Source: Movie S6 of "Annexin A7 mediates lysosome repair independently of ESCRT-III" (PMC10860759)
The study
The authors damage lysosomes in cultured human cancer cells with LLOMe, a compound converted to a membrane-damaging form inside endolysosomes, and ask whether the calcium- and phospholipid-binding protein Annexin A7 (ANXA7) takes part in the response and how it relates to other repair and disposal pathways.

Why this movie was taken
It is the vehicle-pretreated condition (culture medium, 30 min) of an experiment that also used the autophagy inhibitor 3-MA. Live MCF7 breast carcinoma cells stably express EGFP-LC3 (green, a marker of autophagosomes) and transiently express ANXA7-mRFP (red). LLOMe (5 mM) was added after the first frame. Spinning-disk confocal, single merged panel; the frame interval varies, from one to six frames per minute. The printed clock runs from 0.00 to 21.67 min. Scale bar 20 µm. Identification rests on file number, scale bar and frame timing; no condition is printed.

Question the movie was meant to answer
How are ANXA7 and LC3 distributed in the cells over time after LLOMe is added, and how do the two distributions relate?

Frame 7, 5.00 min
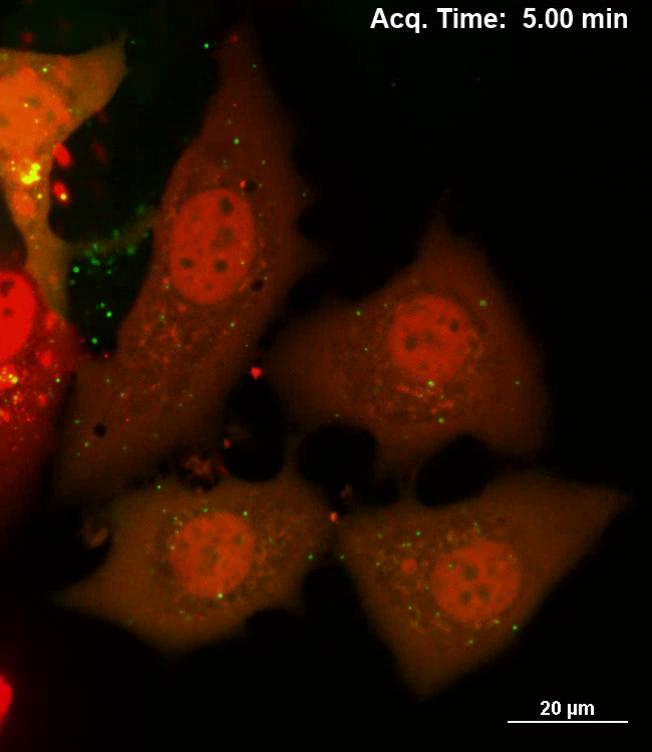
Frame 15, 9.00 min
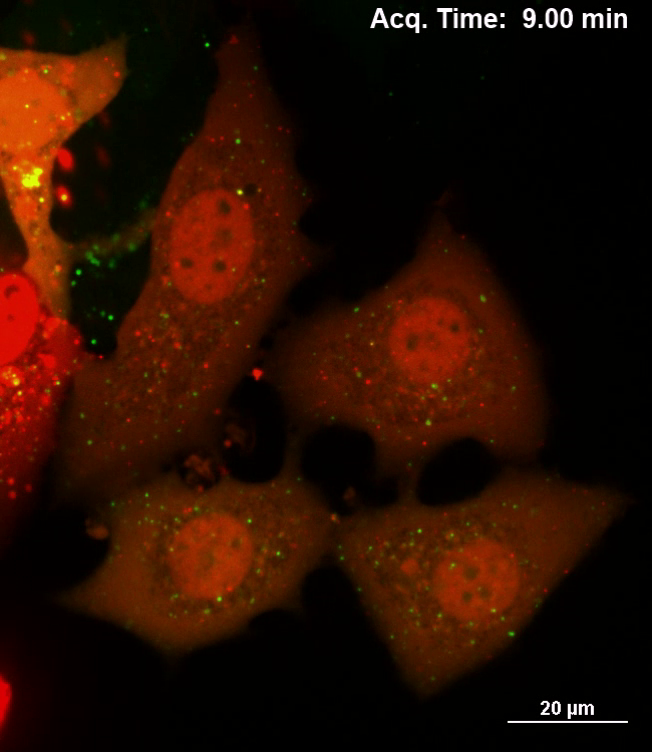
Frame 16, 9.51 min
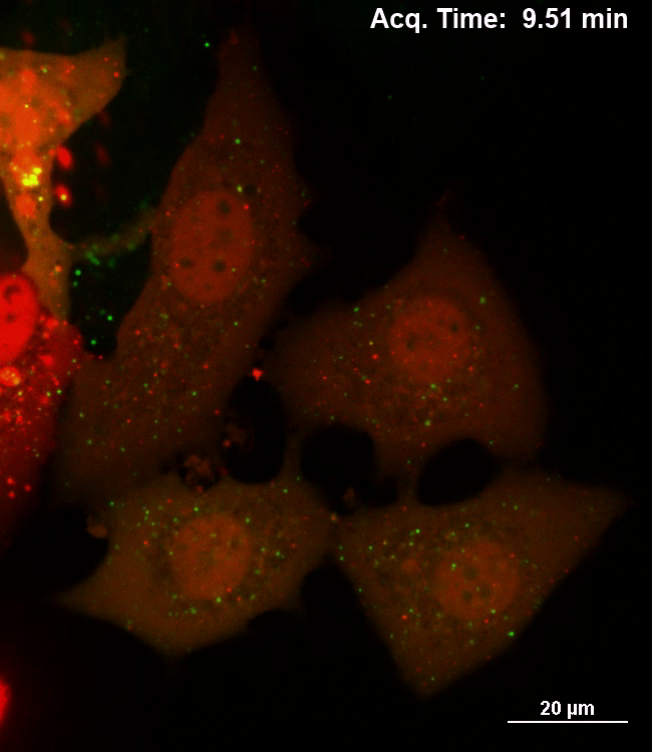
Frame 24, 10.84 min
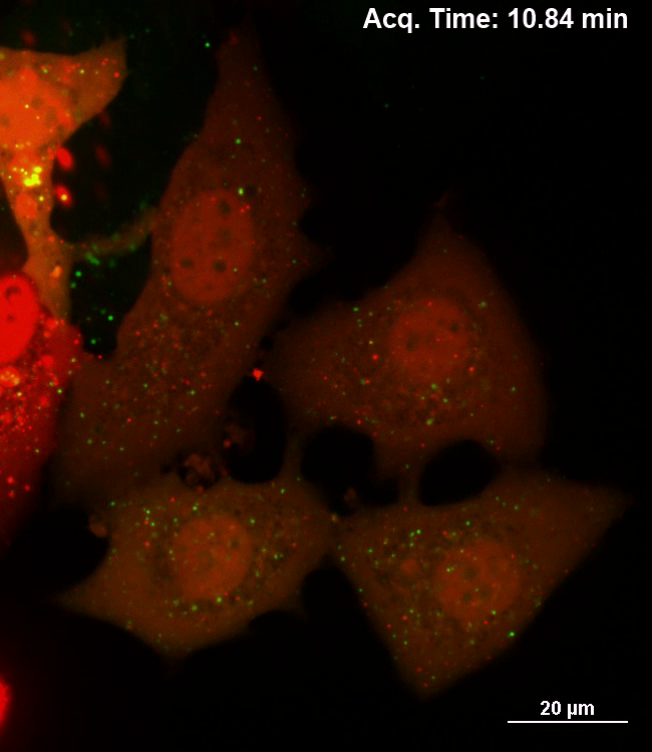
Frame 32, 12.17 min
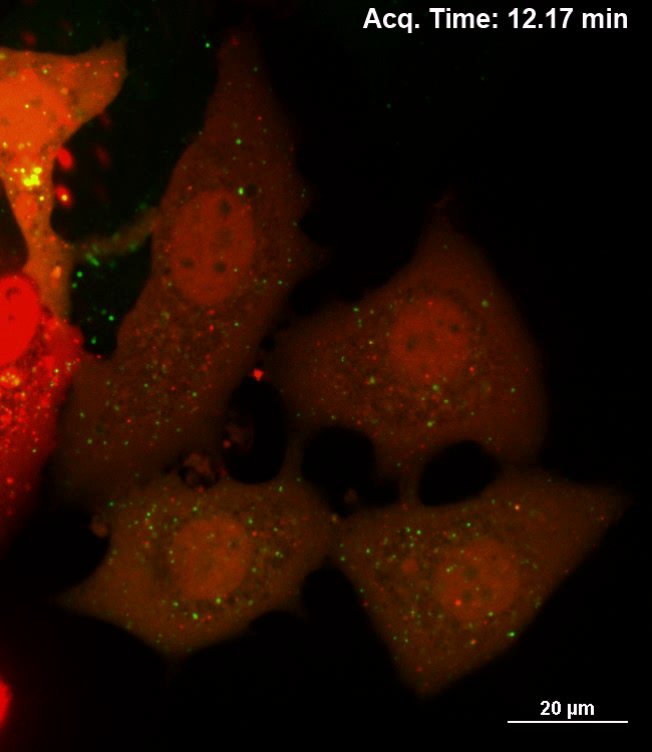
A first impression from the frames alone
Only the vacuole that acquired an early ANXA7 focus keeps its dark lumen. Seen: an ANXA7 focus appears on the wall of the upper vacuole at 3.00 min. The other two vacuoles show no clear ANXA7 focus and lose their dark interiors at about 5.0-5.5 and 5.5-7.5 min. The ANXA7-marked vacuole is still recognisable as a dark disc, though fainter, at 21.67 min. Established: annexins bind acidic phospholipids where calcium rises, and ANXA7 is known to act in membrane repair. Inference: a local ANXA7 patch may seal one vacuole while the unmarked ones become permeable or collapse, which would link recruitment to outcome on single organelles. It is only three vacuoles in one cell, and they may differ in identity, depth or calcium content.

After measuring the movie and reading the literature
Annexin-tagged vacuole stays dark while unmarked ones fill
After a lysosome-damaging drug, the one large vacuole that gained a spot of the repair protein Annexin A7 on its edge stayed dark for 22 minutes while all seven unmarked vacuoles we could score filled or vanished, but one marked vacuole cannot show that the spot protected it.

When lysosomes are damaged with LLOMe, does a patch of Annexin A7 on one organelle decide whether it survives? The pattern the first reader saw is real. The causal reading is untested: it needs more marked vacuoles, 3D, a lumen dye and ANXA7 loss, and these files contain one marked vacuole.

The vacuoles, about 2 µm wide, exclude both fluorescent proteins. The upper one gained a bright ANXA7 focus on its wall between 2.00 and 3.00 min (red peak 7 to 131), and its lumen stayed at 0.4-0.6 of surrounding red to the end. The vacuole at the nucleus's lower edge lost contrast between 5.0 and 5.5 min (0.39 to 0.78), and the tail vacuole from 5.5 to 8.0 min (0.23 to 0.86). Neither had a comparable red focus; weak red spots lay on the nuclear side of the lower one early on. No focus or drift step occurs then.

Two additions. The focus became LC3-positive about two minutes after ANXA7 arrived, and LC3 outlasted ANXA7; here the paper's statement that the two do not co-occur fails, though most red puncta in this movie agree with it. And all three sites later gained LC3. The tail vacuole filled in place and was then ringed, which favours permeabilisation over movement out of plane. The lower one left only an LC3 patch, so collapse or axial shift stays open.

Elsewhere, two vacuoles in Video 7 filled without a preceding focus. One in Video 5, in a cell without visible annexin, filled with GAL3 and gained a GAL3 ring, so this look can mean membrane rupture and needs no tagged ANXA7. One in the ANXA2 movie shrank and faded, and a faint one in the main movie's bottom-right cell was lost. In all, 1 of 1 marked and 0 of 7 unmarked vacuoles stayed dark; luck alone gives 1 in 8, or 1 in 3 within the cell.

Random placement of so bright a focus at a wall is unlikely (1.3%), but a small damaged lysosome docked on a slower-leaking vacuole explains it as well or better. The upper vacuole was less dark from the start, its green lumen signal rose to 0.79, and ANXA7 elsewhere marks ruptured, GAL3-positive vesicles.

The passages, supplement text and Figures 2 and 5 that I examined do not mention these vacuoles. Bulk repair by ANXA7 is the paper's own result, and plugs on single endolysosomes are published for stress granules (PMC10686833). At most this is a new case of a known kind.

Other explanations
1. Docked damaged lysosome (about 40%): a separate small lysosome, hit early, recruits ANXA7 then LC3 and lies between U and the nucleus. For: a compact spot that moves along the wall ((243,186) to (241,191) to about (243,195)), and the order ANXA7 then LC3. Against: it stays on the wall for 18 min and a second spot sits on the opposite side. U's survival would then be coincidence.
2. U differs in identity or degree of damage and leaks more slowly (about 30%). For: less dark at the start (red 0.37-0.42 against 0.23-0.35). Against: its wall gained LC3 late, so it was stressed.
3. The ANXA7 patch sealed U or held it closed (about 17%): evidence as above.
4. Lost vacuoles left the optical plane (about 10%; most open for L, the faint bottom-right one and Video 4). Against: T fills in place with a ring at the same site, nucleus and nucleoli are steady, losses are staggered.
The remaining few per cent is for readings not listed.

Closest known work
Nearest, opened: PMC10860759 (the source): ANXA7 reaches GAL3-positive vesicles and its knockout impairs lysosome repair. Same protein and drug; population readouts, no link from a focus to the fate of one organelle.
PMC10686833 (opened, passages): stress granules form a polarised plug on single GAL3-positive endolysosomes after LLOMe and stabilise them. Same idea of a local patch; G3BP1 in macrophages, not ANXA7.
PMC10561555 (opened, passages): LLOMe drives direct LC3/ATG8 conjugation to lysosome membranes in under 12 min; offers an account of the LC3 rings, no annexin.
PMC12128658, PMC12865045 (search abstracts only): TECPR1/ATG16L1 conjugate LC3 to stressed lysosomes. PMC13374510 (abstract only): annexins form a plug at plasma-membrane wounds.
Yim et al. 2022 (not opened, as cited): annexins A1 and A2 repair larger lysosomal lesions; A7 localised there without promoting repair.
Left as new: one vacuole on which an ANXA7-then-LC3 spot coincides with a kept lumen.

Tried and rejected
Drift, focus step and bleaching: no step at the loss times; the red drop between frames 15 and 16 is handled by ratios.
Green bleed-through at the focus: rejected, red 131 / green 4 at frame 4.
Random placement of the focus: unlikely (1.3%), but chosen after the event, and it does not exclude a docked lysosome.
Automated dark-blob detection to raise n: mostly nucleoli and cell-edge gaps, so vacuoles were scored by eye.
Video 7 late ANXA7 punctum beside a lost vacuole: 1.2-1.3 times local at frames 16-24 and 3.5 at frame 64, after loss at frames 7-10; not a marked-then-lost case, and no clear lumen returned.
Video 3: 6-min gap after frame 1 and small vesicles, so no before/after scoring. Video 1: vesicles too small. Video 2 not opened (limit of five).
Video 7 is 3-MA-treated and Videos 4 and 5 lack tagged ANXA7: controls for loss, not exact repeats.

